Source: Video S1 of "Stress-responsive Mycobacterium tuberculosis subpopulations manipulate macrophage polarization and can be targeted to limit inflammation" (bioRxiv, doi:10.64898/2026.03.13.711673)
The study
The authors use fluorescent reporter strains, single-cell imaging, cell sorting and macrophage infection to study differences between genetically identical M. tuberculosis cells, focusing on GroEL2, an essential chaperone (heat-shock protein).

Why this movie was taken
It follows GroEL2 in individual bacteria without added drug or stress. Exponential-phase bacteria are held in a microfluidic device under a constant flow of fresh 7H9 medium (10 µL/min). They carry an extra copy of GroEL2 fused to the red fluorescent protein mRuby2, under its native promoter, and a cytosolic GFP made constitutively from a strong promoter, as an internal normalization control. The caption does not give the colours; by the paper's convention GroEL2-mRuby is magenta and GFP green, so overlap looks pale or grey. Single panel, two fluorescence channels merged, 100x objective. One image every 3 h, clock printed in hours, from 0 to 84 h. Scale bar 5 µm.

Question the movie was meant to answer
How does the GroEL2 signal vary between cells and over time, and does it bear any relation to how the cells grow?

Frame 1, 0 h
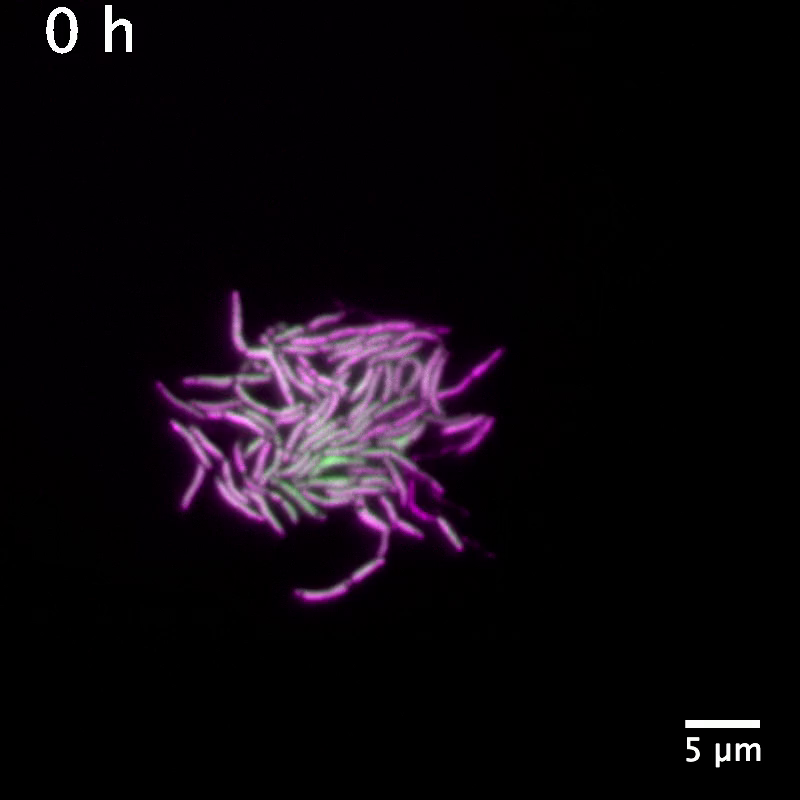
These are *Mycobacterium tuberculosis* rods, which elongate by inserting new wall near their poles, divide by snapping at a septum, and tend to stay stuck together as cords. Their doubling time in rich medium is usually close to a day, so 84 h should cover only a few generations. GroEL2 is the essential chaperone that helps newly made or damaged proteins fold. Here an extra copy fused to mRuby2, under the native promoter, reports its abundance, while constitutive GFP indicates how much a cell is expressing in general. With medium constantly renewed and no stress applied, differences between sisters and neighbours should arise largely from within the cells, and the movie asks whether they track growth.

The bacteria already form a crowded microcolony of roughly a hundred aligned rods, with bent chains splaying from its edge, as expected for dividing cells that remain attached. Nearly all carry both reporters, but their balance differs: a few plump rods low in the interior are GFP-dominated, whereas many protruding peripheral cells are GroEL2-rich relative to GFP. Heterogeneity therefore precedes any treatment. The edge bias could reflect position or lineage, though blur and stacking of cells may contribute. One frame cannot yet show which cells are growing.

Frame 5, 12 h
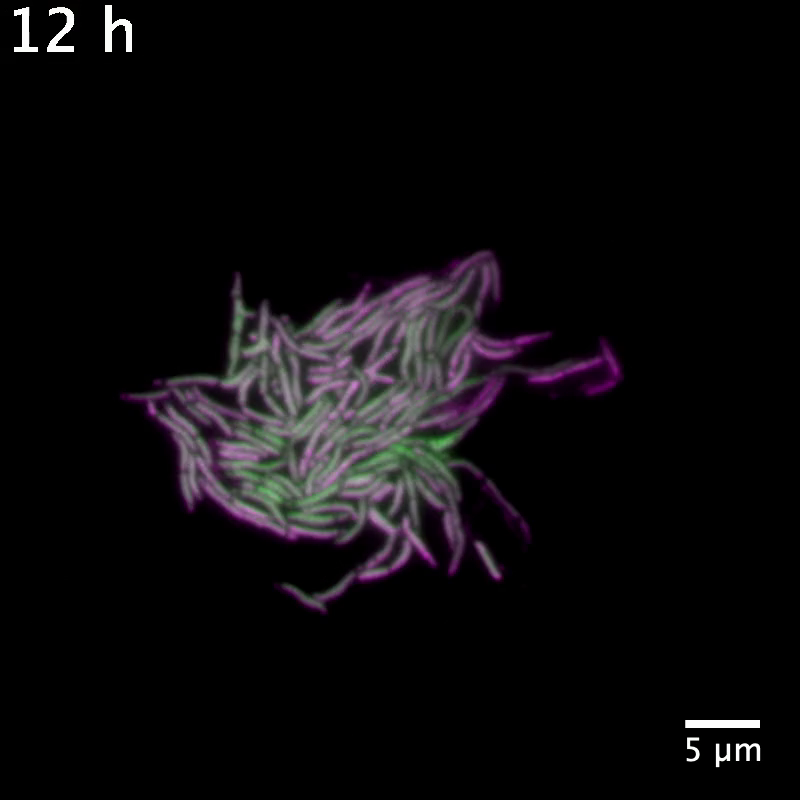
The bacteria are growing and dividing, and the colony spreads as elongating rods push their attached neighbours outward, its area rising by about a third. In the lower chain, a rod swings out sideways between 3 and 6 h, consistent with the snapping separation of sisters that stay joined at one end. Growth is uneven: the lone rod off the lower right edge lengthens only from about 2.6 to 2.9 µm.

Across most of the colony, GroEL2-mRuby2 falls relative to GFP, mainly over the first 6 h. Total mRuby2 signal also dips while total GFP rises, so dilution by growth cannot be the whole cause; turnover as loading stress eases, bleaching or a focus change could add to it. The upper-left protruding rod loses its GroEL2 excess while staying at the edge, so position alone does not fix the level. A right-hand chain stays GroEL2-rich as it extends, then swings round between 9 and 12 h.

Just inside the left edge, a bent pair of rods is almost GFP-free by 3 h yet still carries GroEL2, then fades by 12 h. GFP leaking from damaged cells is one guess; defocus is another.

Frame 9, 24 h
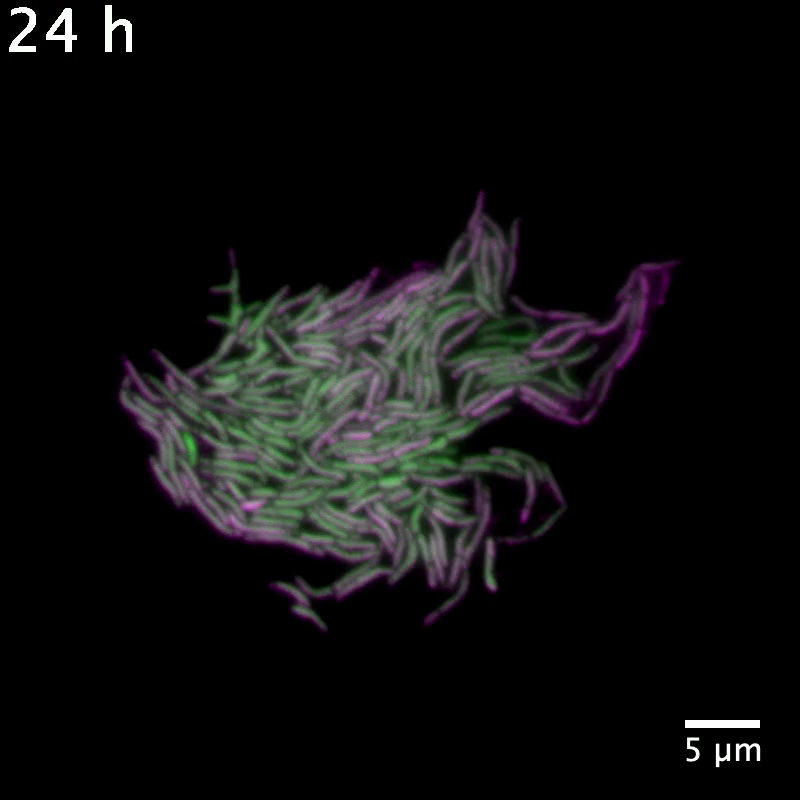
The colony keeps growing at about the pace expected for *M. tuberculosis*: its area reaches nearly twice the starting value, rods fill the interior gaps, and attached chains lengthen, buckle and fold. Between 12 and 15 h a rod in the lower-left chain swings aside from its neighbour, consistent with another snapping division. The lone rod off the lower right edge turns upright and lengthens from about 2.9 to 3.5 µm, roughly half the colony's rate, so it is slow but not arrested.

GroEL2-mRuby2 slips further relative to GFP until about 18 h, then levels off. The lone rod reaches the same balance as the colony despite its slower growth, so faster growth is not needed for the fall. Individual cells still diverge in opposite directions. One rod inside the left edge becomes strongly GFP-dominant from 15 h onward, and another in the lower-left interior stands out as GroEL2-rich by 21 h. Uniform bleaching or dilution cannot produce both, which points to cell-specific expression or turnover, though cell overlap could exaggerate either. The right-hand chain stays GroEL2-rich in its outer part, while rods near its base are more balanced. GroEL2 level therefore still does not predict growth in any simple way.

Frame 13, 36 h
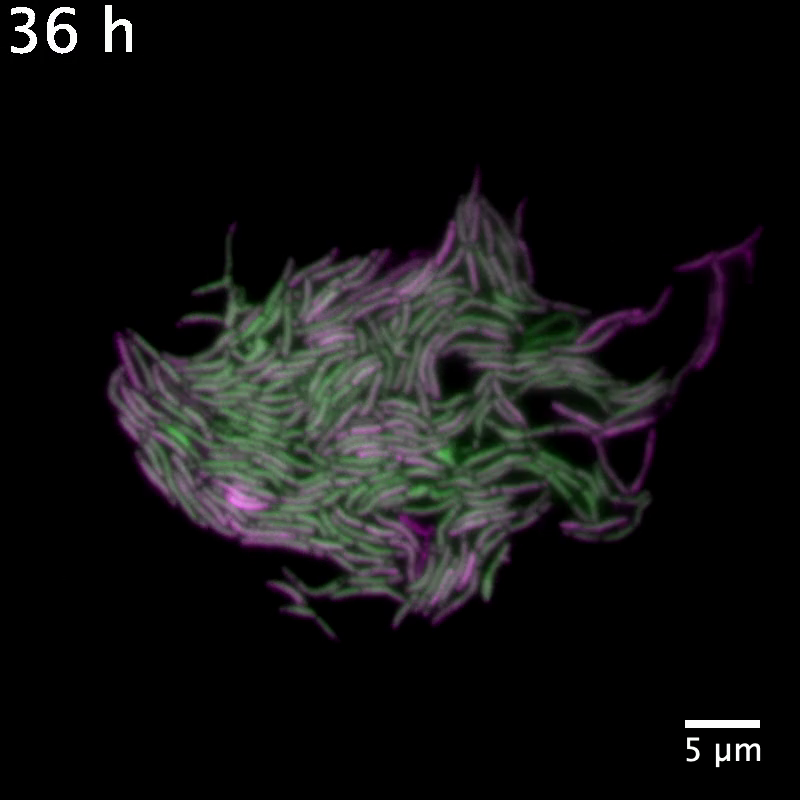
The colony keeps expanding unevenly, as attached rods lengthen, fold and pull open gaps on its right side, while its average GroEL2:GFP balance stays level. The outer right-hand chain stays GroEL2-rich while its tip advances about 5 µm, though growth behind it may supply much of that push. By 30 h, a GroEL2-rich pair bends away from the chain as a V, consistent with sisters still hinged at a pole.

Inside the lower-left edge, the GroEL2-rich rod becomes a patch, its brightest area growing from about 0.5 to 2.6 µm². That is more than one rod covers, so sisters or stacked neighbours probably contribute, but the raised ratio suggests real accumulation. GFP-rich cells are not all arrested: the left-edge rod lengthens from about 2.3 to 2.8 µm as its excess eases, and the lone lower-right rod reaches about 4 µm, its lower half becoming GFP-rich while the upper stays balanced. Plump GFP-dominant cells beside the central gap do stay stubby.

At 36 h, rods in the lower colony lose most of their GFP within 3 h while GroEL2 signal there hardly changes. This looks like GFP loss, perhaps leakage or quenching in a failing cell, rather than induction; movement out of focus remains possible.

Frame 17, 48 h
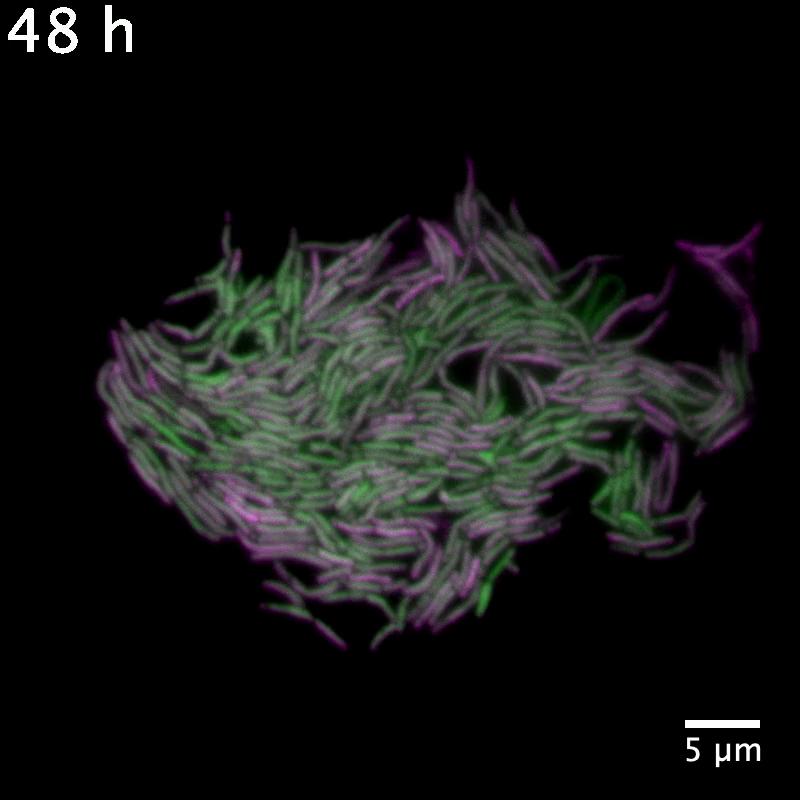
Growth is now strongest among the balanced rods at the right of the colony, where lengthening cells pack into a broad, many-rowed band. The GroEL2-rich outer chain at the far right adds little length of its own: its tip stalls while its base is pushed outward and the chain folds. The earlier tip advance was therefore probably driven mostly by growth behind it, which fits slower growth in these cells, although the chain is dim, nearly GFP-free and partly out of focus. The GroEL2-rich V folds shut into parallel rods, and the GFP-dominant bundle beside it buckles abruptly after 45 h, as growth loads chains still joined at their poles.

The bright lower-left GroEL2 patch gives way to several moderately enriched rods, so it was either a transient excess diluted by growth or stacked cells spreading out. The lower rods that lost GFP dim sharply by 39 h, leaving a faint GroEL2 remnant in the gap, which fits failing cells better than stable induction.

The former lone rod now lies against the lower edge as a short chain. A side branch swings out from its upper half by 39 h, consistent with a snapping division, and its lower, stubby daughter becomes strongly GFP-dominant while the upper cells stay nearer balance, so related cells can diverge.

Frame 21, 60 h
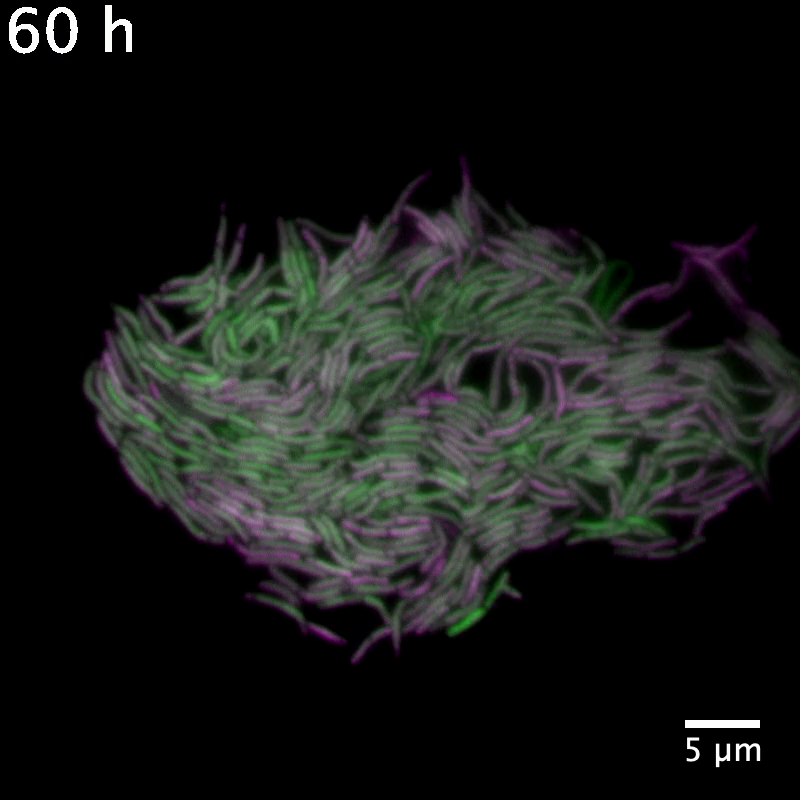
The balanced rods keep driving growth, closing the cleft between the right-hand band and lower bundle as both broaden, until the band's tip leaves view by about 57 h. Moderately GFP-dominant rods in the upper left also curl into a whorl and fill their gap, so a mildly low GroEL2:GFP balance does not appear to prevent growth.

The Y-shaped chain keeps nearly the same outline while the expanding colony swings its lower limb outward; the GroEL2-rich pair that closed earlier is mainly tipped over. The Y stands out because it is nearly GFP-free, its GroEL2 signal being no brighter than that of ordinary rods, so it may hold failing or defocused cells rather than chaperone-loaded ones. Nearby, a faint, GFP-only hairpin also stays fixed. Extreme GFP dominance does not always mean arrest, however: the strongly GFP-dominant rod at the lower edge lengthens from about 2.2 to 3.0 µm as its neighbours turn it, though flattening of a tilted cell may add to this.

At 60 h a GroEL2-rich patch appears left of the central gap. A rod there loses GFP within 3 h while GroEL2 signal rises, so the contrast is not induction alone; a stressed or failing cell, or replacement by a cell moving into focus, could explain it.

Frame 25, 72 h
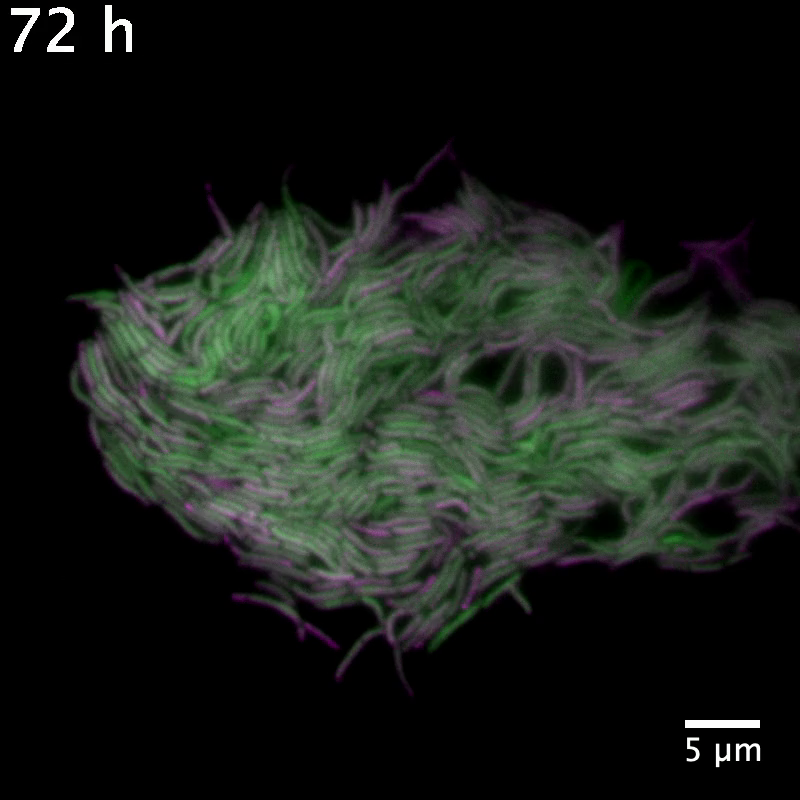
The colony is still growing, with balanced rods lengthening toward the right and two modestly GroEL2-rich rods pushing out from the lower edge. As the right side spreads, it pulls open gaps bridged by attached rods. The GFP-dominant whorl also packs more tightly, probably partly by stacking, so a mildly low GroEL2:GFP balance remains compatible with growth.

The nearly GFP-free Y-shaped chain and the GFP-only hairpin barely change outline, so the most extreme reporter balances still mark cells that are not visibly growing. Moderate GroEL2 enrichment behaves differently: a compact group right of the central gap keeps about 1.4 times the colony's GroEL2:GFP ratio while broadening by further side-by-side rods, from roughly 1.7 to 2.2 µm across. These may be sisters sharing an inherited state and still growing, though stacking could widen the group.

The GFP-dominant rod at the lower edge also grows, from about 3.0 µm at 60 h to 4.1 µm at 69 h. Both reporters dim as it becomes longer and thinner, yet GFP still exceeds GroEL2 about twofold, so low relative GroEL2 does not stop it. The patch left of the central gap remains GFP-poor throughout but shrinks and weakens by 72 h, so it was not a one-frame flicker.

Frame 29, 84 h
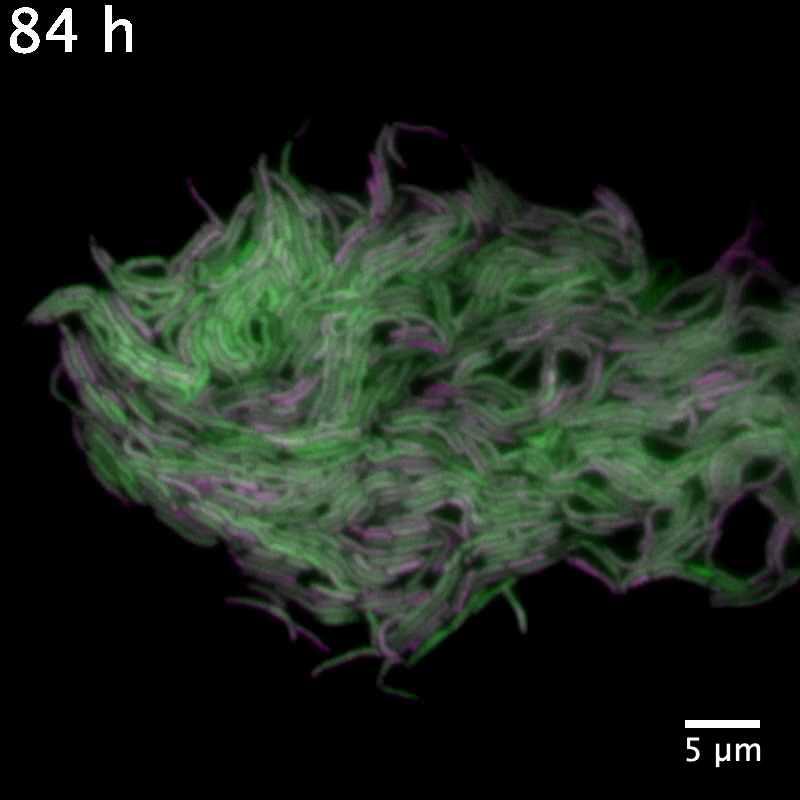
The colony keeps growing to the end, and cells still joined by their walls convert that growth into buckling and tearing. The lower-right gap opens into a rounded hole as the attached rods around it are drawn into arches, while a bundle pushes out from the left edge and a long chain folds over at the top.

GroEL2-mRuby2 slips further relative to GFP in most rods, including the growing whorl, but mainly because GFP brightens: GroEL2 signal per colony area hardly changes. Stacking may lift both, so GroEL2 per cell could still be falling. A rod protruding from the lower edge lengthens, bends and loses its GroEL2 excess. The compact GroEL2-rich group right of the central gap stays enriched but is sheared by its neighbours, and the Y-shaped chain is pushed aside after 78 h rather than visibly extending. Near the centre, the patch beside the gap remains faintly GFP-poor, and an already enriched rod above it loses GFP at 84 h and stands out more; these look like continuing states rather than newly induced cells.

Over 84 h without added stress, GroEL2 therefore varies between cells and over time. Nearly GFP-free, GroEL2-retaining cells do not visibly grow, but moderate excess is compatible with growth, and no causal link is shown.

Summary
These *M. tuberculosis* rods elongate, divide and often stay attached, so growth folds and pushes chains instead of scattering cells. The colony covers roughly twice its starting area by 24 h and three times by 48 h, consistent with a doubling time near a day, then slower spread as cells stack; later it leaves view. GroEL2-mRuby2 reports the chaperone under its own promoter, against constitutive GFP. At 0 h most rods are GroEL2-rich or balanced. The ratio falls colony-wide, mainly in the first 6 h, then stays nearly level from about 18 to 60 h. Total mRuby2 signal dips at first while GFP rises, so dilution by growth cannot explain the whole fall; relief from loading stress, bleaching or focus may contribute.

Individual cells still diverge: a GroEL2-rich rod and a GFP-dominant rod stand out by 24 h. From 48 to 60 h balanced rods fill the right side, while the nearly GFP-free Y-shaped chain barely changes outline. After 60 h the ratio slips again, mainly because GFP brightens; scattered GroEL2-rich groups remain at 84 h.

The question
The movie answers this partly. GroEL2 relative to GFP clearly varies between neighbours in the same medium (0, 24, 60 and 84 h) and changes over time, with a general fall and local rises. The relation to growth is weak at moderate levels: a GroEL2-rich group right of the central gap keeps its excess while broadening from 60 to 72 h, and a strongly GFP-dominant rod also grows. The clearest link is at the extreme, where the Y-shaped chain hardly extends from 48 to 84 h. Its GroEL2 signal is no brighter than that of ordinary rods, however; what it lacks is GFP, so failing or defocused cells could look the same. Cause and direction remain open. Stacking, defocus and the lack of lineage measurements limit the evidence.

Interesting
1. Some striking GroEL2-rich patches begin with GFP loss. Rods in the lower colony lose GFP between 33 and 36 h with little change in GroEL2, and a rod left of the central gap does so by 60 h as GroEL2 rises. Leakage or quenching of GFP in failing cells could mimic chaperone induction. Confidence is moderate for the loss and low for the cause, because cells may move in depth. A membrane-integrity dye and image stacks would test it.

2. Related cells can diverge. The lone lower-right rod lengthens from about 2.6 to 3.5 µm by 24 h, slower than the colony, then forms a chain whose lower daughter is strongly GFP-dominant by 48 h and grows from about 3.0 to 4.1 µm between 60 and 69 h, while other cells in the chain stay nearer balance. Confidence is moderate; tracking isolated lineages with pulsed wall labels would help.

3. GroEL2 enrichment may be inherited. One bright rod in the lower-left interior at 24 h becomes an enriched group at 36 and 48 h, and the group right of the central gap keeps its excess to 84 h. Confidence is low, since stacking could mimic it; confocal tracking comparing sisters with unrelated neighbours would help.

4. Attachment shapes the colony. Rods curl into a whorl by 60 h and arch around holes by 84 h. Confidence is high for the deformation and moderate for growth pressure as its cause. Altering septal hydrolases, such as RipA, which separates daughter cells in this species [PMC12977500], detergent or flow would test this.

